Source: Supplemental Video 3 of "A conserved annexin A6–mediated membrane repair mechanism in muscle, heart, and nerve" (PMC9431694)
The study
The authors used CRISPR/Cas9 to add a green fluorescent protein (TurboGFP) to the carboxy terminus of annexin A6 at its own gene locus in mice, so that the tagged protein is not overexpressed. Annexin A6 is a calcium-dependent, phospholipid-binding protein. They wound the plasma membrane of isolated living cells with a laser and image the tagged protein.

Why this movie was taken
It is the neuron experiment. Mixed cortical and hippocampal neurons from embryonic Anxa6gfp mice (about day 15-16) were cultured for about 7 days, placed in Ringer's buffer with 1 mM calcium and injured with a focused laser. Whether the mice were heterozygous or homozygous is not stated. Single panel; green is annexin A6-GFP, with no second marker. The time lapse covers about 60 s in 14 frames; no clock, scale bar or wound mark is visible in the frames checked, and the exact frame of injury is not stated.

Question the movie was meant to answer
Does the distribution or brightness of annexin A6-GFP in a neuron change after laser injury, and if so, where and when?

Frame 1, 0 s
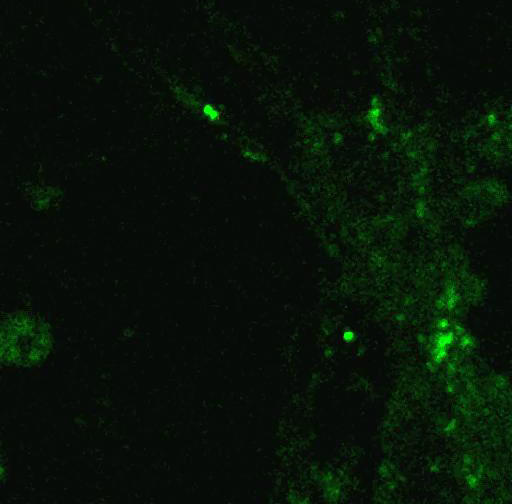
Neurons keep free calcium near 100 nM inside while this bath holds 1 mM, so a hole in the plasma membrane lets calcium flood in down a roughly ten-thousand-fold gradient. Annexin A6 can act as a sensor of that breach: at resting calcium it is largely soluble in the cytosol, and when calcium rises its two annexin cores bind acidic phospholipids such as phosphatidylserine on the inner membrane face. In injured muscle fibres it gathers within seconds into a cap over the lesion. The laser tests whether endogenous annexin A6 in neurons also moves, and whether it does so only at the wound or throughout the cell.

At this point most of the annexin A6-GFP looks dispersed, as a weak, grainy signal through the broad cell area and along a thin process that tapers away from it, with no continuous bright rim at the membrane. This fits a resting, mostly cytosolic pool expressed at native level. Compact bright spots already sit on the process and in clusters over the cell bodies; they may be annexin A6 on endosomes or lysosomes, or autofluorescent debris, and without a second marker they cannot be told apart. None can be called a repair cap yet, since neither the wound site nor the injury time is known.

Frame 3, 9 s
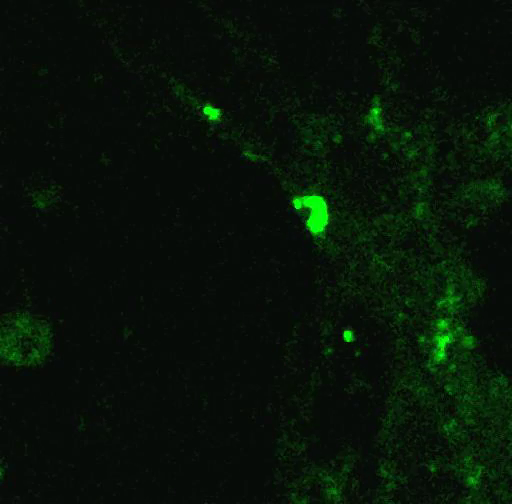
Annexin A6 has collected into one dense crescent at the edge of the neuron, where the thin process meets the broader cell area. It was absent at 0 s and by 5 s had about nine-tenths of the area it has at 9 s, so the laser probably struck in between and this is probably the wound. Calcium entering there would make nearby annexin A6 stick to the inner membrane face. Diffusion could deliver the existing cytosolic pool in seconds, without new synthesis.

The crescent's hollow side faces the cell exterior, as if annexin A6 lines the cytoplasmic side of the breach. In human muscle cells annexin A6 also arrives within seconds, but the finished cap, about a minute later, sits outside the cell (PMC7409186), so the resemblance is only partial. From 5 to 9 s the crescent grows about a tenth, while a small bead at its outer tip becomes distinct; saturation hides loading within it. The older spots stay in place, though the one on the process has become larger and about a quarter brighter since 0 s, so a weaker gain away from the wound is possible. Laser-induced autofluorescence could contribute, and without a membrane-leak dye the frames do not show whether the hole is sealed.

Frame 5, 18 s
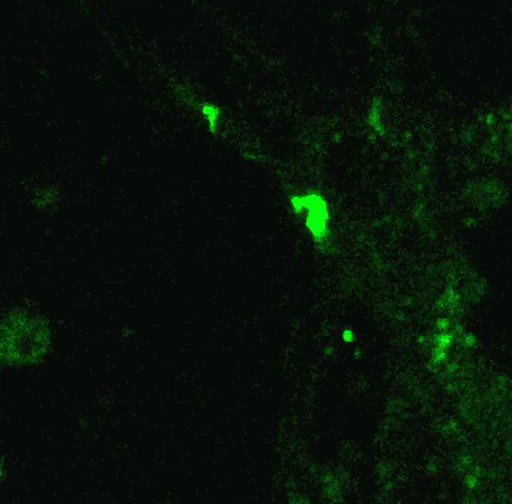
Annexin A6 is still building up at the presumed wound, but more slowly than in its first seconds. Between 9 and 18 s the crescent's wound-facing hollow partly fills, its outer bead fuses with the main body, and the end farther from the process lengthens along the cell edge into a dim tail. Calcium probably still reaches fresh membrane beside the lesion and keeps recruiting annexin A6. Because each molecule has two annexin cores, it could also draw membrane folds or vesicles together, making the cap more compact. Rising brightness around a saturated core could also look like spreading.

The bright spot out on the process stretches stepwise into a short streak, which modifies the earlier view that the old spots stay put. Calcium may be spreading along the process and recruiting annexin A6 there, or an organelle or the neurite itself may be deforming. The isolated spot and clusters over the broad cell area hold position, so the response remains local rather than cell-wide.

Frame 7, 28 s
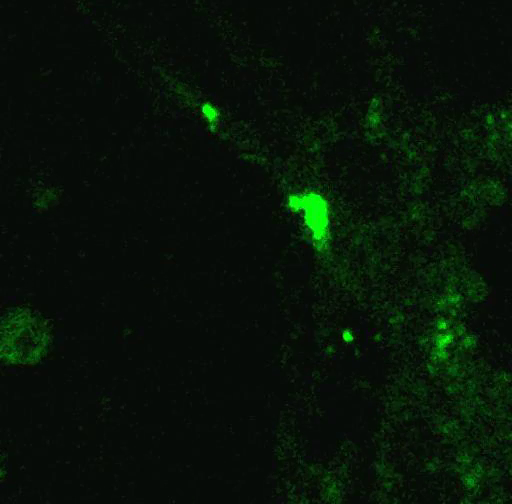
Annexin A6 is still accumulating at the presumed wound, with no sign of a plateau. Over these 10 s the cap's bright area grows by about a sixth, roughly the same absolute gain as in the 10 s before, and is now about one and a half times its size at 5 s. It keeps its hooked shape while its tail brightens and lengthens along the cell edge and its outer tip thickens.

The dispersed annexin A6 of this cell body now appears partly drawn down: the weak signal across it is about a quarter lower than in the first 5 s and that over the dark, probably nuclear region about half, a larger loss than in most neighbouring areas. This fits an existing cytosolic pool feeding the cap, although some bleaching or a small focus change could add to it. Annexin binding normally reverses when calcium falls, so a cap that still grows suggests that local calcium remains high or that annexin A6 is being trapped among cross-linked membranes. Neither shows that the hole is sealed.

The streak on the process shortens again, its end nearer the cap fading by 28 s. This weakens the idea of calcium-driven recruitment spreading along the neurite; a moving or deforming organelle, or a slight focus change, fits better. The other clusters show no sustained gain, so new accumulation remains local even though its supply seems to come from much of the cell body.

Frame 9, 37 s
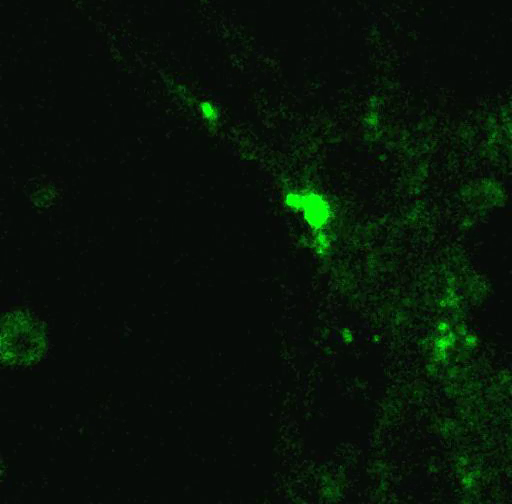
Annexin A6 at the presumed wound is being reorganised rather than simply added. From 28 to 37 s the main body of the cap rounds up and bulges slightly into the cell, while the tail along the cell edge thins at its base and becomes a dimmer string of grains. The outer bead stays attached. This weakens the earlier picture of steady spread along the edge.

Cross-linking of membranes by annexin A6, or pulling by cortical actin, could gather the cap into a tighter mass. In the tail, falling calcium may be releasing annexin A6, or the membrane it coats may be breaking into folds or vesicles; grains that persist rather than fade evenly fit the second slightly better. A small focus change could also contribute, and none of this shows that the hole has closed.

The process spot is compact again and the distant clusters gain little, so the response remains local.

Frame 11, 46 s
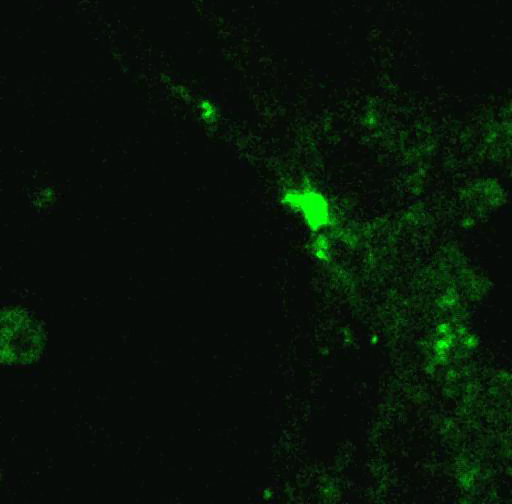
Annexin A6 begins to appear inside the neuron beyond the cap. Signal just inward of the cap's inner corner had crept up since about 32 s, then rises by about two-thirds between 42 and 46 s as a haze, with fainter gains along the border of the dark, probably nuclear region. Calcium reaching deeper membranes could recruit it there; a focus change could also contribute.

The cap itself shows little net growth but keeps changing shape. The outer bead merges into a pointed arm by 46 s, and a short spike appears on the side facing the process. The rounded bulge becomes more angular, so the rounding at 37 s was not the start of steady compaction. Cross-linked membrane folds pulled by cortical actin could do this, but there is no actin marker to test it.

In the tail, annexin A6 resolves into two compact grains, the outer one brighter, with a dim gap separating them from the cap. The arm and grains lie slightly outside the cell outline seen at 0 s, so coated membrane may be bulging outward. Persisting grains favour coated folds or vesicles over uniform release as calcium falls, though this does not show shedding.

The process spot dims and becomes curved, and of two small distant spots one fades while the other brightens. These mixed changes suggest organelle movement or slight focus drift, not a calcium wave; the sustained response stays near the wound.

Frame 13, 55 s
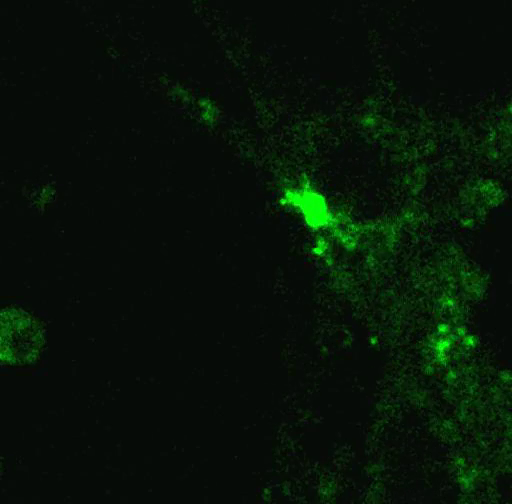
Annexin A6 is now gathering on structures deeper in the neuron, beyond the cap. From the cap's inner corner a faint haze at 46 s brightens by 51 s into a strand, and by 55 s into a grainy mesh with small dark centres, reaching inward about one cap length. A fainter extension follows the border of a dim rounded region, possibly the nucleus. Calcium still leaking in, or released from internal stores, could be driving annexin A6 onto vesicles or endoplasmic reticulum; the hollow profiles fit coated vesicles, but without a membrane marker this is a guess, and focus drift could contribute.

The cap itself stays about the same size. Its arm becomes beaded again, with a distinct bead at the tip, so the merger seen at 46 s did not last. The tail's grains rearrange and a small grain appears farther along the edge, again favouring folds or vesicles.

The process spot fades and distant clusters gain little, so the response has extended inward without becoming cell-wide.

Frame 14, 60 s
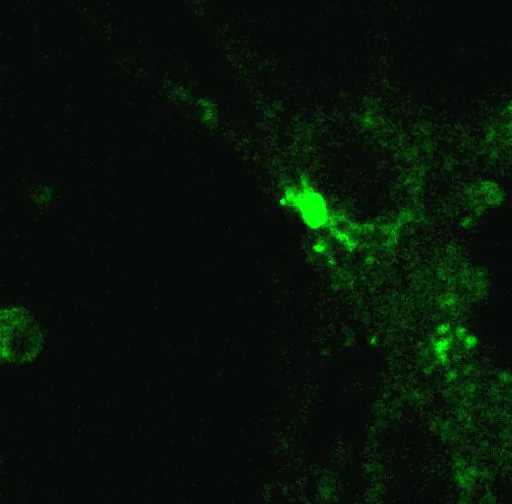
Annexin A6 is still moving onto what are probably internal membranes beyond the cap. Between 55 and 60 s the grainy mesh at the cap's inner corner sharpens into a short, bright strand, while the fainter extension becomes a more continuous band that curves along the border of the dark rounded region, probably the nucleus, and sends a branch deeper. These linked strands fit endoplasmic reticulum or the outer nuclear envelope better than the separate coated vesicles favoured at 55 s, though without a membrane marker this is a guess. The border facing away from the wound shows little or no gain over its starting level, which favours calcium or annexin A6 reaching membranes from the wound side; focus drift could still add to the sharpening. In injured human muscle cells annexin A6 mainly binds the plasma membrane rather than deep vesicles (PMC7409186), so such inward spread would be a difference.

The cap's main body stays about the same size and saturated, and the tail grains persist. Far from the wound the process spot dims and the clusters do not gain. Annexin A6 therefore responded within about 5 s, stayed at the presumed wound to the end, and spread inward late. Accumulation remained on the wound side of the cell, although an earlier fall in the dispersed signal suggests that much of the cell body supplied it. Whether the hole sealed remains unknown.

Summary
Neurons keep free calcium low, so a plasma membrane breach in 1 mM calcium should flood the nearby cytoplasm. Annexin A6 is known to respond to such a rise by binding acidic phospholipids on the inner membrane face. Here the endogenous protein was mostly dispersed at 0 s, with a few pre-existing bright spots. By 5 s it had formed a dense crescent where the process meets the broader cell area, fast enough to come from existing protein rather than new synthesis. After that burst the cap kept growing at a slower but steady pace, to about one and a half times its 5 s area by 28 s, as its hollow partly filled and a tail formed along the cell edge. Over the same time the dispersed signal in the cell body fell by about a quarter, consistent with that pool feeding the cap. From 32 to 46 s the cap changed shape, its bright area dipping by about a tenth, while its tail broke into grains, perhaps because cross-linked membranes were folding or being pulled. From about 46 s annexin A6 appeared inward of the cap, by 51-60 s on strands that are probably internal membranes. The cap persisted to the end; neither calcium nor membrane sealing was measured.

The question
Yes: annexin A6-GFP became strongly concentrated at one site, probably the laser wound. The 0 s frame lacks this cap; it is present by 5 s and still there at 60 s. The 18 and 28 s frames show it enlarged, the 37 and 46 s frames show it reshaped with a granular tail, and the 60 s frame shows strands reaching inward. Distant clusters show no sustained gain, so accumulation is local, although the dispersed signal dims across much of the cell body. The movie answers clearly that redistribution occurs and where it is greatest, but only partly when, because the injury frame is unmarked. Saturation prevents measuring loading, and the movie does not test repair.

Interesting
1. Annexin A6 becomes obvious inward of the cap at 46 s, after a slight rise from about 32 s, and forms branching strands by 51-60 s, partly bordering a dark rounded region. The border away from the wound gains little or nothing. This could mean delayed binding to endoplasmic reticulum or nuclear envelope, or membrane moving into focus, since spots elsewhere fade over the same period. Confidence is moderate that the signal is real, low on its identity. Test: fast z-stacks with organelle markers and a calcium indicator.

2. The tail becomes separate grains by 46 s that rearrange but persist at 60 s, lying slightly outside the cell's starting outline. Annexin A6 may coat folds or vesicles, possibly preceding shedding or internalisation; in human muscle cells the mature cap also sits outside the cell (PMC7409186). Confidence is moderate for the fragmentation, low for the mechanism. Test: membrane dye, correlative electron microscopy, and actin or ESCRT inhibition.

3. The bright spot on the process gains about half its starting brightness and lengthens by 14-18 s, compacts by 37 s, then dims below its starting level into a curved shape by 60 s. Deformation alone would not add signal, so an organelle may have briefly recruited annexin A6 and then released it, though focus drift is equally plausible. Confidence is low. Test: lysosome and endosome markers, unwounded controls and z-stacks.

